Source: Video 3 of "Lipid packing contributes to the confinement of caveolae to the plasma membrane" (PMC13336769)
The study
The authors use Dyngo-4a, a small compound known as a dynamin inhibitor, to ask what controls the behaviour of caveolae, small invaginations of the plasma membrane. They use live imaging, electron microscopy, model membranes and simulations.

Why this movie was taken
It is a check on what the Cav1-GFP spots are during drug treatment. The cell is a mouse dynamin triple knockout (TKO) fibroblast, in which tamoxifen removes all three dynamins, treated with Dyngo-4a (30 µM for 30 min before imaging in the standard protocol). It expresses Cav1-GFP (caveolin1, a membrane protein of the caveola coat) and mCherry-cavin1 (a peripheral coat protein). Green is presumably Cav1-GFP and magenta mCherry-cavin1, with overlap paler; the colours are not stated. Imaging is probably TIRF, which shows the basal membrane and what lies close to it. Single panel; the small box at top right appears to be a viewer overview. The printed clock runs from 0 to about 5 min 2 s. Scale bar 5 µm.

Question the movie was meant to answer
In a Dyngo-4a-treated cell, do Cav1 spots also carry cavin1, and does this change over time?

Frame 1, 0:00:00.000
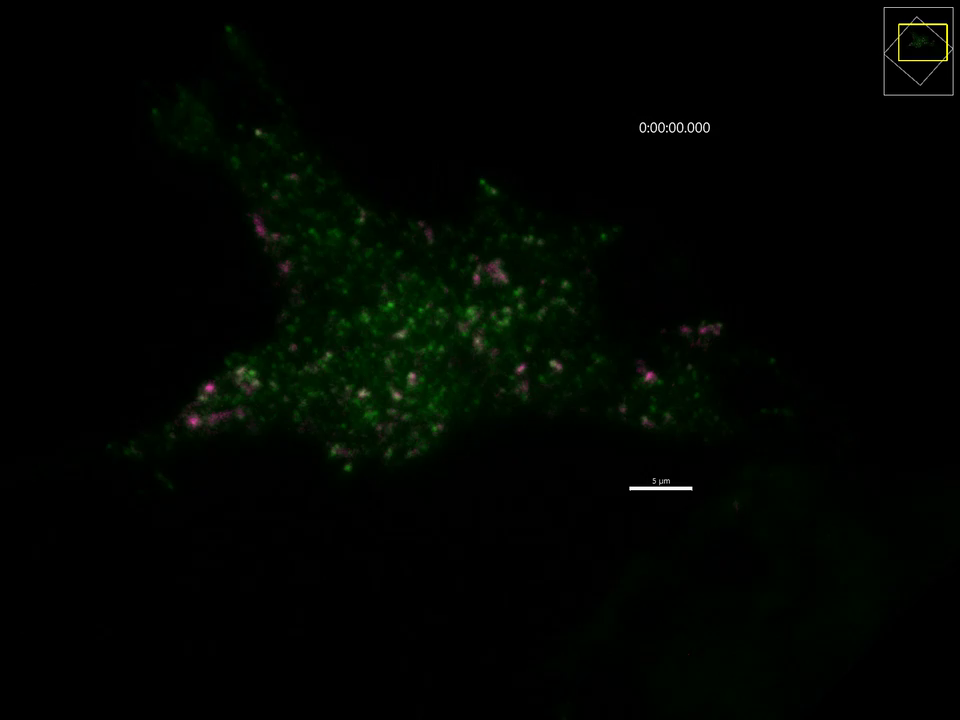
This fibroblast builds caveolae from two interlocking parts: caveolin1, which is inserted in the membrane as oligomeric discs, and cavin1, a cytosolic protein that binds caveolin-rich, negatively charged membrane from the cytoplasmic side and helps hold the bulb shape. In other mouse fibroblasts cavin1 sits on more than 90% of caveolin1 spots and stays on shallow as well as bulb-shaped caveolae (PMC9700719), although swelling can release some of the coat (PMC3903133). Cavin1 on a Cav1 spot therefore marks an assembled coat, not how curved it is. Dynamin has been proposed to act at the caveola neck, but fibroblasts lacking all three dynamins keep caveolae of normal number and shape (PMC9700719), and Dyngo-4a blocks membrane ruffling and fluid uptake even in such cells (reviewed in PMC8145957). Any effect of the drug here must come through another target, perhaps the membrane itself.

At the start, already in drug, the cell holds a mixed population. Many small Cav1 spots crowd the central basal surface, and a subset carries clear cavin1, including larger clusters that are probably grouped caveolae. Cavin1 dominates in several patches near the edges and in the protrusions. Spots with only visible Cav1 could be caveolin scaffolds without a coat, endosomal or secretory carriers, or caveolae carrying too little tagged cavin1 to detect, since untagged cavin1 may also be present. One frame cannot show their stability.

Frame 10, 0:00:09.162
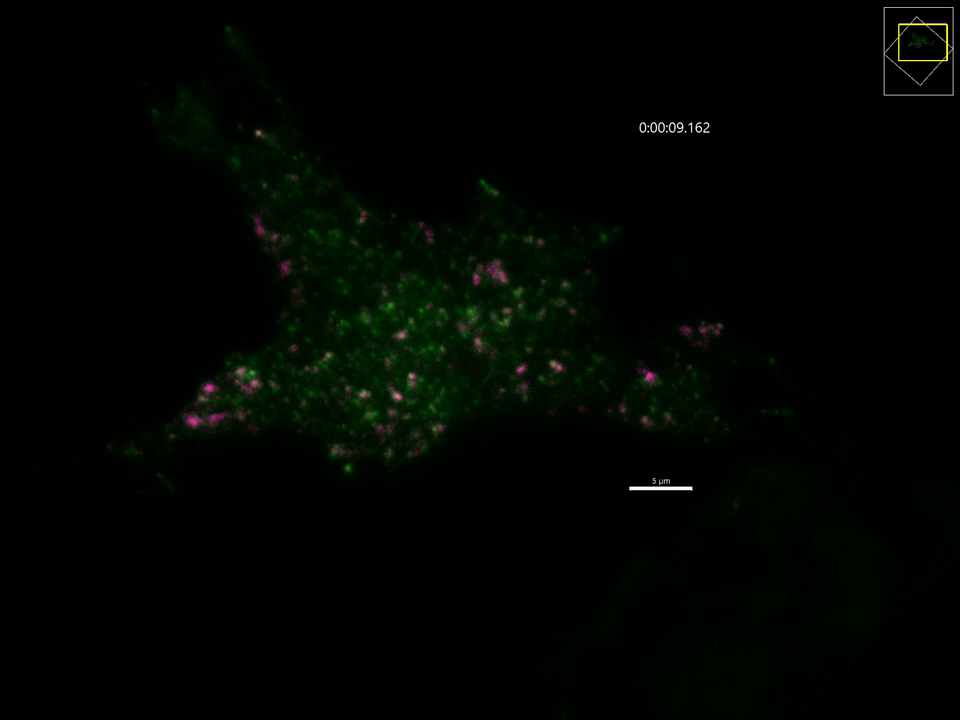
The cavin1-bearing structures are holding their places: over nine seconds the elongated patches in the left protrusion, the cluster near the upper centre and the group at the right edge keep their positions and outlines. Freely diffusing vesicles or motor-driven carriers would usually move visibly in this time, so these are probably caveolae, single or grouped, that remain anchored in or confined near the basal membrane. Cavin1 also stays on them, with no sign of coat loss.

Many spots that looked mixed now appear richer in cavin1 relative to Cav1, including one in the upper protrusion and several in the central body. Cavin1 signal rises by about a quarter on spots right across the cell while Cav1 falls by about 5%. Separate coats would be unlikely to load cavin1 in step, so a change in mCherry detection is the likelier cause and this is not evidence of recruitment.

The small, crowded Cav1-only spots are just as still. Their fine pattern is almost the same from image to image, and the typical spot shifts by only about 20 nm per three-second step, close to the measuring noise. They are therefore probably anchored or confined at the membrane too, whether or not they carry a coat.

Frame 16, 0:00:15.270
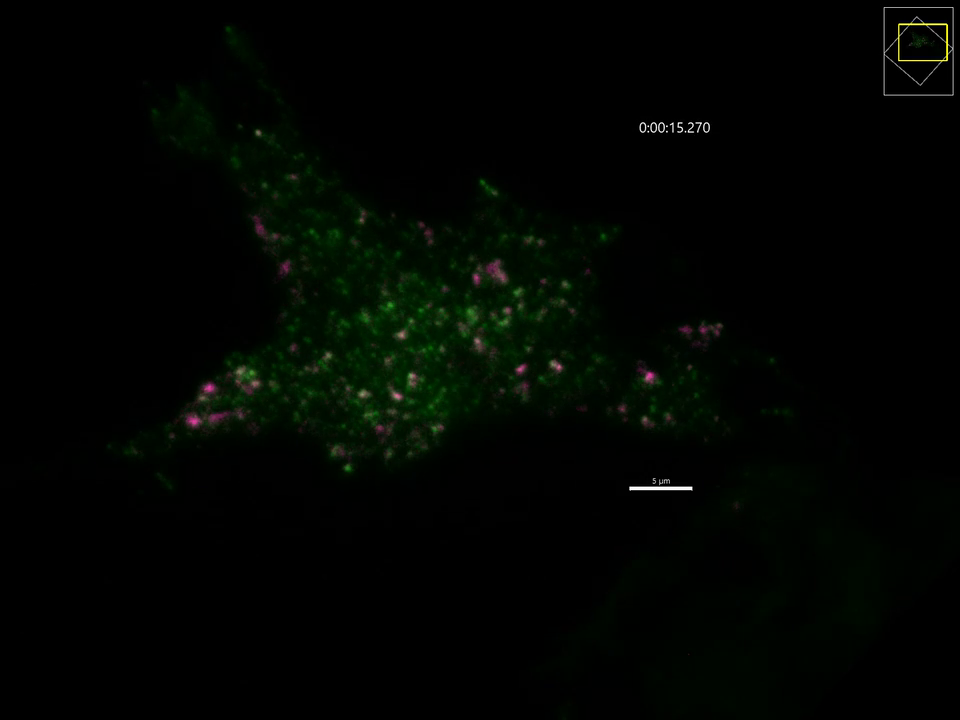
The larger cavin1-bearing assemblies stay put and keep their coats. The patches in the left protrusion, the upper-central cluster and the group at the right edge keep their positions and outlines through 15 seconds, with Cav1 still visible on the mixed spots in the left protrusion and at the right edge. This strengthens the view that they are caveolae, single or grouped, confined at or near the basal membrane.

The spot in the upper protrusion has swung back toward Cav1 while staying in place, so its apparent cavin1 enrichment in the last note was reversible and should not be read as recruitment. Nor does the swing show coat loss: one small spot can change its ratio through detection noise, slight movement in depth or a passing Cav1 structure.

Between the stable assemblies, the dim Cav1-only spots also keep their pattern and do not visibly gain cavin1. Their brightness fluctuates, but most remain at the same sites. Confinement is therefore not a special property of the strongly coated clusters; it extends to Cav1 spots with little or no visible cavin1.

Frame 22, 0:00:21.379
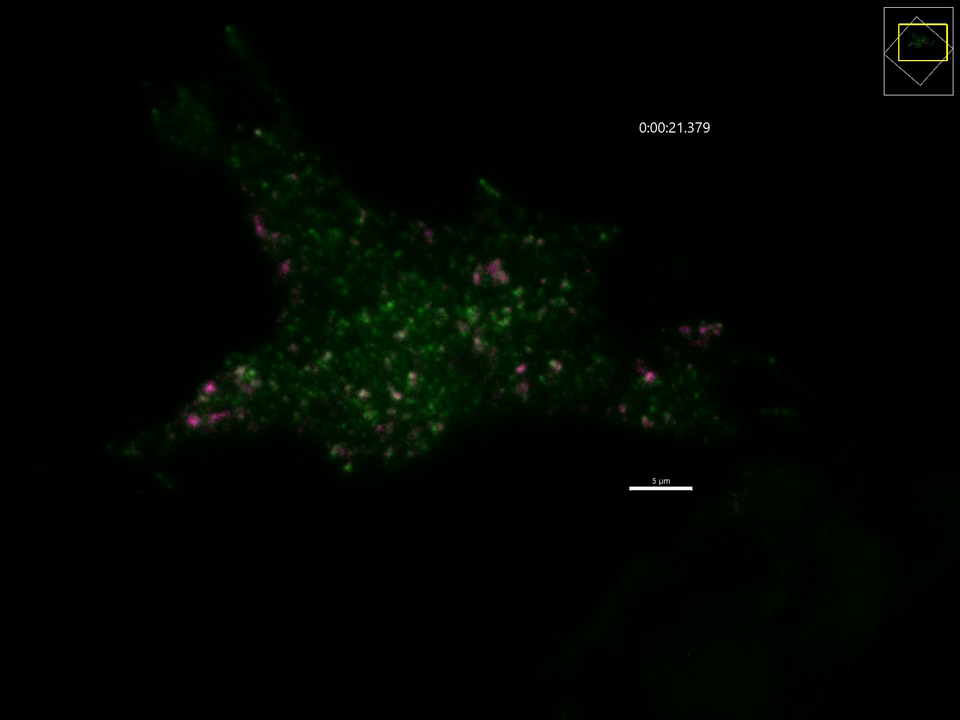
The cavin1-bearing caveolae remain confined, and this now includes smaller ones. Several compact mixed spots in the central and lower body keep their places among their neighbours through 21 seconds, as do the large assemblies in the protrusions and upper centre. Confinement therefore does not depend only on being part of a big cluster, although each spot could still contain several caveolae. The cell edge is also still, so these spots are not simply being carried along by a moving cell.

One mixed spot is an exception. In the ring-like cluster at the inner end of the left protrusion, the spot nearest the cell body loses about a fifth of its Cav1 and more of its cavin1 between 0:15 and 0:21, while its neighbours stay. Both coat proteins falling together fits one or a few caveolae leaving the basal membrane or moving out of focus better than cavin1 shedding alone.

Elsewhere cavin1 falls by about 15% in the last three seconds on spots across the whole cell, with Cav1 nearly unchanged, so that dip is probably a detection change and not coat disassembly. The dim Cav1-only spots keep their sites, with no clear case of one gaining cavin1.

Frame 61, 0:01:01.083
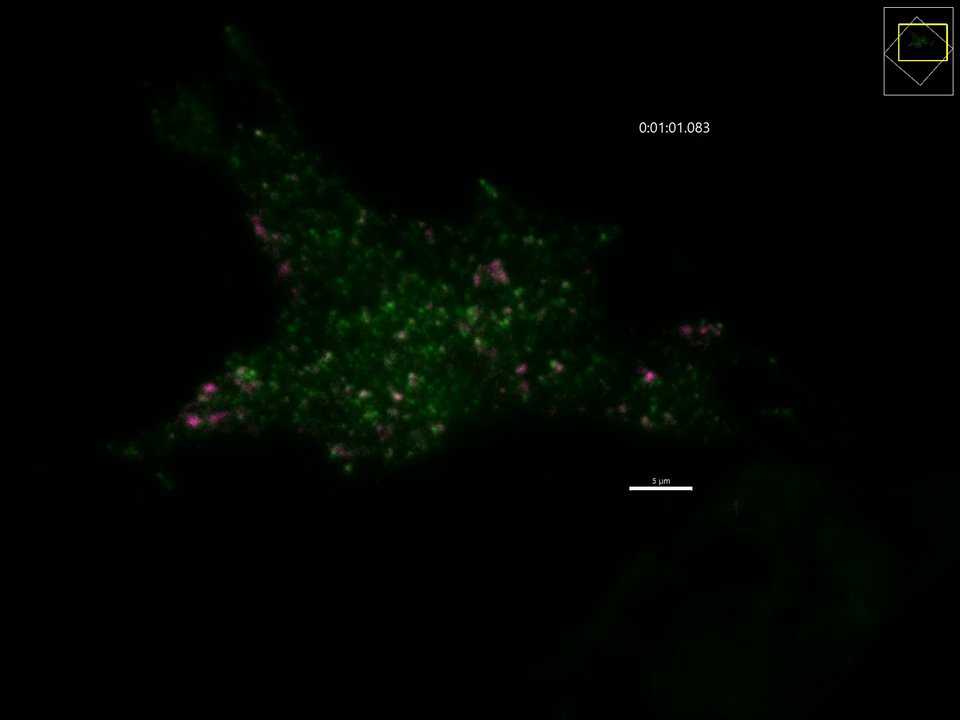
The cavin1-bearing caveolae stay confined and coated through the first minute. Over these 40 seconds the assemblies in the left protrusion, the upper-central cluster and most compact mixed spots in the body keep their places. The mixed spot that faded at the inner end of the left protrusion does not recover, so that small loss was lasting. The cavin1 dip in the upper-central cluster did not progress to coat loss, since its cavin1 signal and outline persist. As dynamin should be absent, the confinement does not require dynamin.

The upper of the two upper-left edge patches begins to strengthen after 0:40, by about a fifth in both Cav1 and cavin1, while other sites hold or dim. This could be a few coated caveolae joining or coming closer to the basal membrane there.

Cav1-dominant sites also persist, including a small group in the upper body and a dimming spot on the lower edge, and so do most of the dim ones around them. These sites may be caveolae with too little tagged cavin1 to detect, or uncoated caveolin scaffolds. Even near the upper spike, where one Cav1 spot brightens and dims repeatedly, the change is in brightness and not in place.

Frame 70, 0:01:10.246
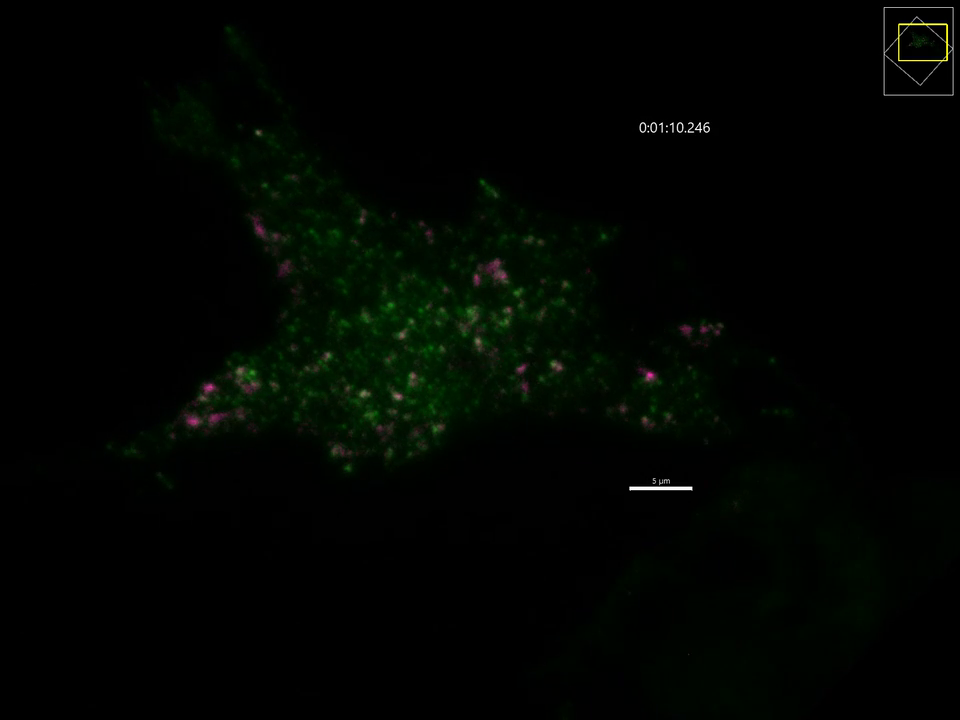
The cavin1-bearing caveolae hardly changed over these nine seconds. The assemblies in the left protrusion, along the upper-left edge and at the right edge, and nearly all compact mixed spots in the body, keep their places and their cavin1, with no clear departure, fusion or coat loss.

One small site below and to the left of the upper-central cluster brightens in Cav1 and cavin1 together between 0:58 and 1:04 and is still up at 1:10. Both proteins rising at once fits a coated caveola or vesicle coming nearer the basal membrane better than cavin1 loading onto bare caveolin.

The upper-central cluster stays anchored as a whole, although the brightness within and between its lobes shifts from image to image. Several caveolae jostling within a confined group could do this, but the shifts are no larger than the flicker elsewhere, so they do not show the cluster splitting.

Cav1 looks slightly dimmer across the central body without its persistent spots disappearing, which fits GFP bleaching or a small focus change better than caveolin leaving the membrane. Many Cav1 spots still show no detectable cavin1.

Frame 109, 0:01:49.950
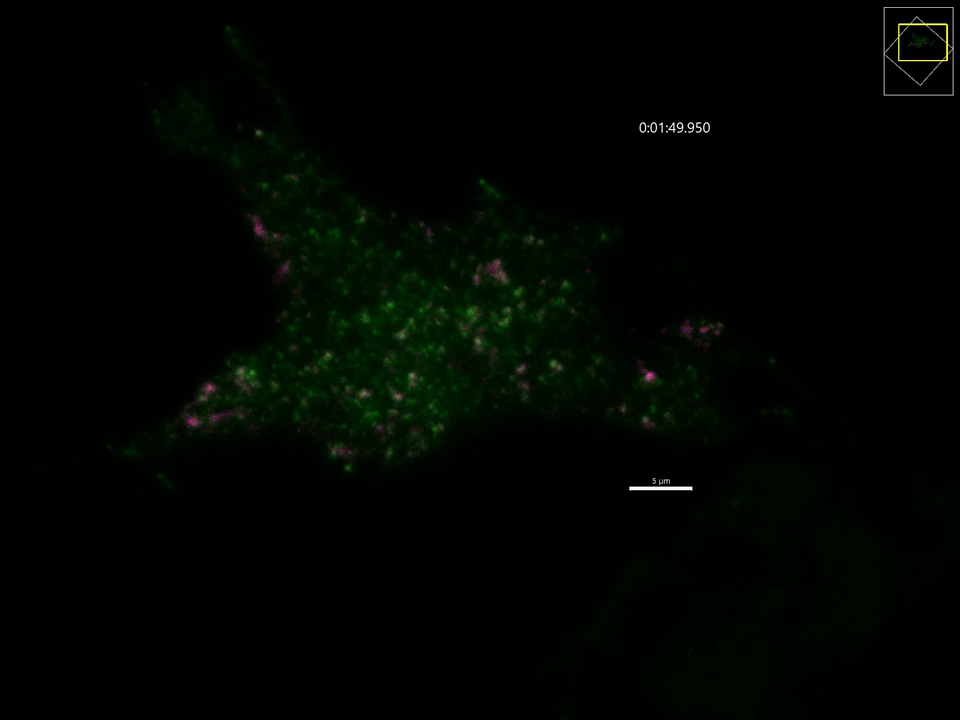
Most cavin1-bearing caveolae stay confined for another 40 seconds, but small coated structures now come and go beside them. On the lower flank of the bright cavin1-rich site in the right part of the cell, an extra cavin1 lobe appears at 1:32, holds for about 15 seconds and is gone by 1:50, while the main site stays put. A coated caveola or vesicle docking beside an anchored group and then leaving would do this. At 1:44 a small spot also appears at a previously dim place on the left side of the body, in Cav1 and cavin1 together, and is still there at 1:50.

The upper of the two upper-left edge patches has grown to about one and a half times its starting cavin1, with Cav1 up by about a third, although cavin1 is fading in the cell as a whole. Coated caveolae have probably gathered there.

Cavin1 is about 14% dimmer across the cell, and the elongated patch in the left protrusion has thinned to a streak. Coat disassembly should strike individual sites and leave Cav1 behind, whereas this fading is mild and widespread, so mCherry bleaching is the likelier cause. Most Cav1 spots without detectable cavin1 stay that way.

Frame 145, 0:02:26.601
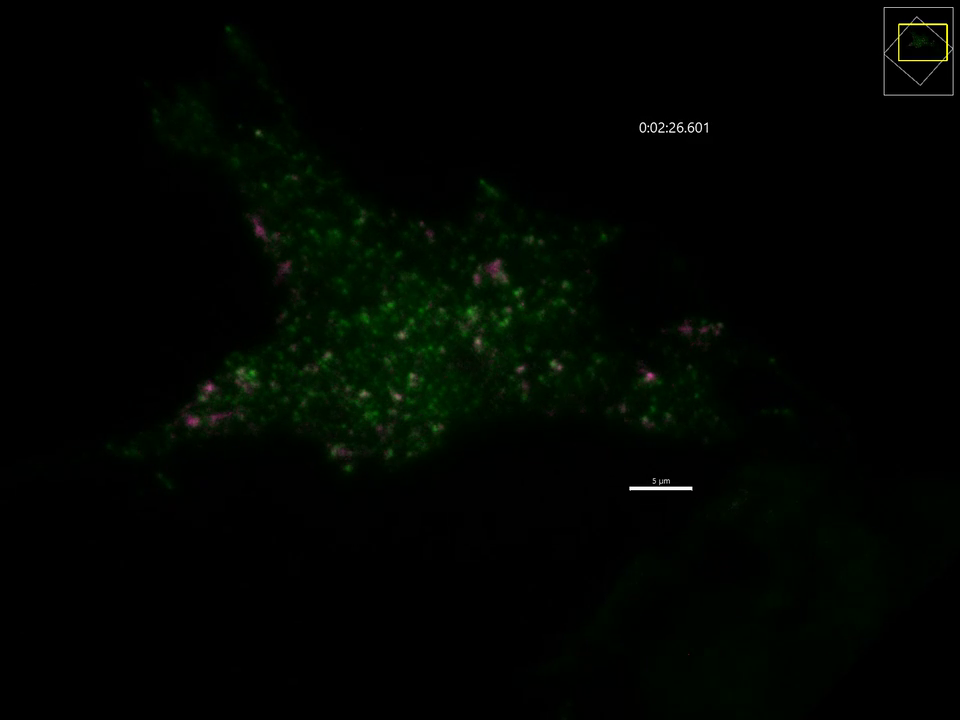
The cavin1-bearing caveolae remain confined and coated through almost two and a half minutes. The patches along the upper-left edge, the upper-central cluster, the right-edge groups and most compact mixed spots in the body keep their places. The small spot that appeared on the left side of the body at 1:44 is also still there, though its cavin1 fluctuates.

One site just above the left lobe of the upper-central cluster carries cavin1 for only about ten seconds, from 1:59 to 2:08, with a small rise in Cav1. A coated vesicle visiting the basal membrane would explain this.

Cavin1 on spots across the cell strengthened slightly around 2:05 to 2:20 and then dimmed again, without the spots moving. The widespread fading I put down to mCherry bleaching is therefore partly reversible, so detection changes probably contribute, and it gives still less support to coat disassembly. In the left protrusion, the thin cavin1 streak has shortened as its far end faded, while its brighter part stayed put. A few caveolae may have left or lost cavin1 there, but that end was already near the detection limit.

Most Cav1 spots that lacked visible cavin1 still lack it.

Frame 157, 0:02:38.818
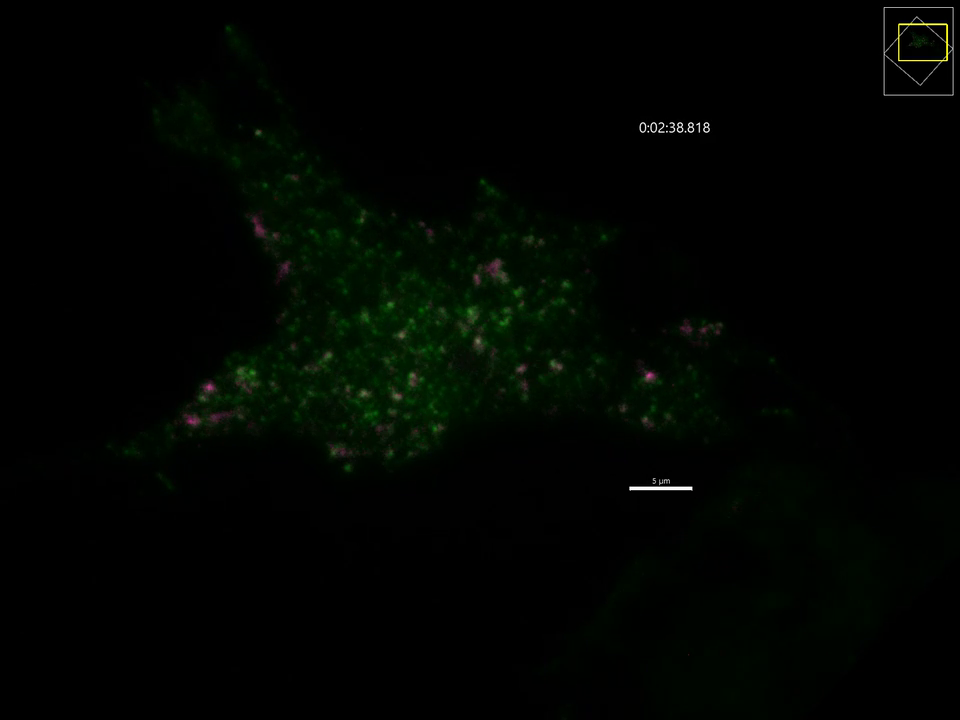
The established cavin1-bearing caveolae did not visibly change over these 12 seconds. The patches along the upper-left edge, the upper-central cluster, the right-edge groups and the compact mixed spots in the body keep their places and their cavin1, so the coats still look stable and confined, with no clear departure or fusion.

A faint cavin1 spot appears at 2:36 in the lower left body with a small rise in Cav1, and is still there in the last image. It may be a single weakly labelled caveola reaching the basal membrane, but two images cannot show how long it stays.

In the left protrusion, the cavin1 streak varies in length from image to image but does not keep shrinking, and its faint far end is still detectable. The shortening in my last note is therefore better read as fluctuation near the detection limit than as caveolae leaving or losing cavin1.

Cav1 ends about 5% dimmer across the cell with the spots in place, while cell-wide cavin1 ends where it began, so this is a detection change and not loss of protein. Many Cav1 spots still lack detectable cavin1.

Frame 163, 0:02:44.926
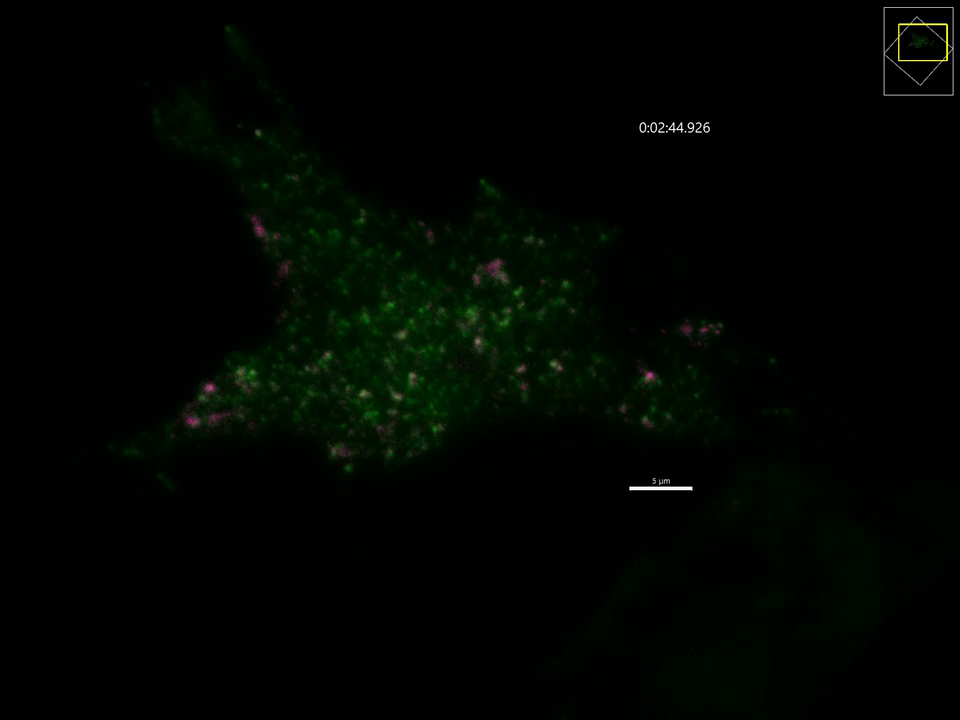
The cavin1-bearing caveolae did not visibly change over these six seconds. The patches along the upper-left edge, the upper-central cluster, the cavin1 streak in the left protrusion, the right-edge groups and the compact mixed spots in the body all keep their places, with no clear departure, fusion or coat loss. The faint spot that appeared in the lower left body at 2:36 is still present.

Cavin1 rises by about 10% on mixed spots at 2:41.9, in the lower body and left protrusion alike, and falls back by the next image three seconds later. Coats at separate sites would be unlikely to load and shed cavin1 together that fast. A detection change is the likelier cause, which again argues against reading single-image ratio shifts as recruitment or disassembly.

Many Cav1 spots still lack detectable cavin1, so the mixed population persists.

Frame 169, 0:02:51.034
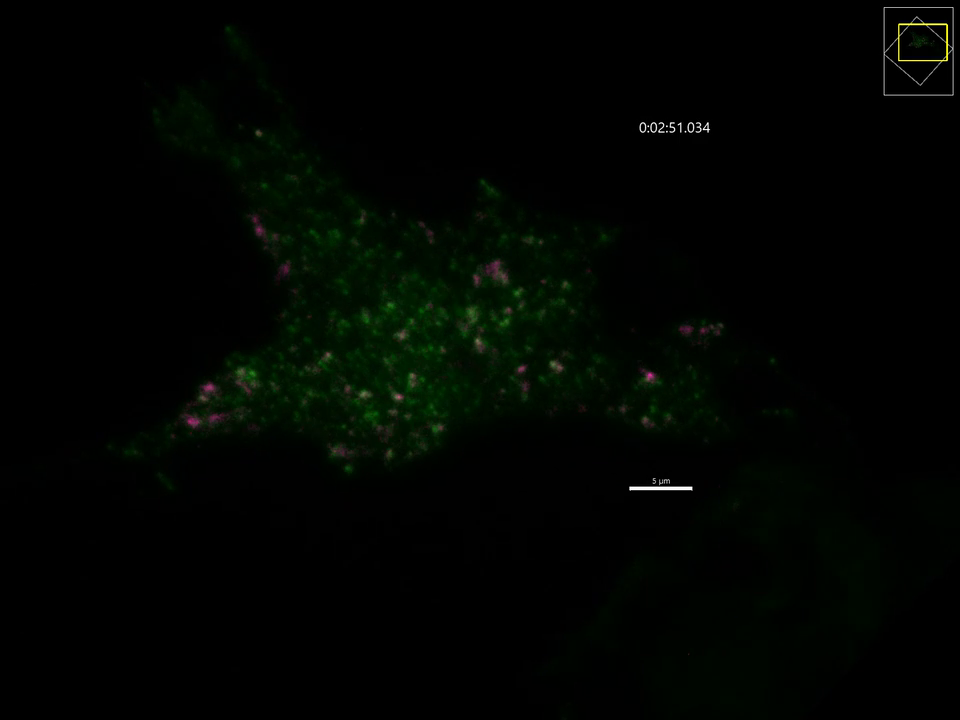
The cavin1-bearing caveolae did not visibly change over these six seconds. The patches along the upper-left edge, the upper-central cluster, the right-edge groups and the compact mixed spots in the body keep their places and their cavin1, so most of these coats have now stayed assembled and confined for nearly three minutes, with no clear departure or fusion.

Cav1 dims slightly across the body in the last image, so a few mixed spots, including one in the lower body, look richer in cavin1 without having moved. A lower Cav1 signal raises that ratio without any cavin1 arriving, and bleaching or a small focus change is the likelier cause. The cavin1 streak in the left protrusion is still present and a little more distinct, which again fits a stable group of caveolae whose faint end sits near the detection limit.

Many Cav1 spots still lack detectable cavin1, while the faint cavin1 spot that appeared in the lower left body at 2:36 stays.

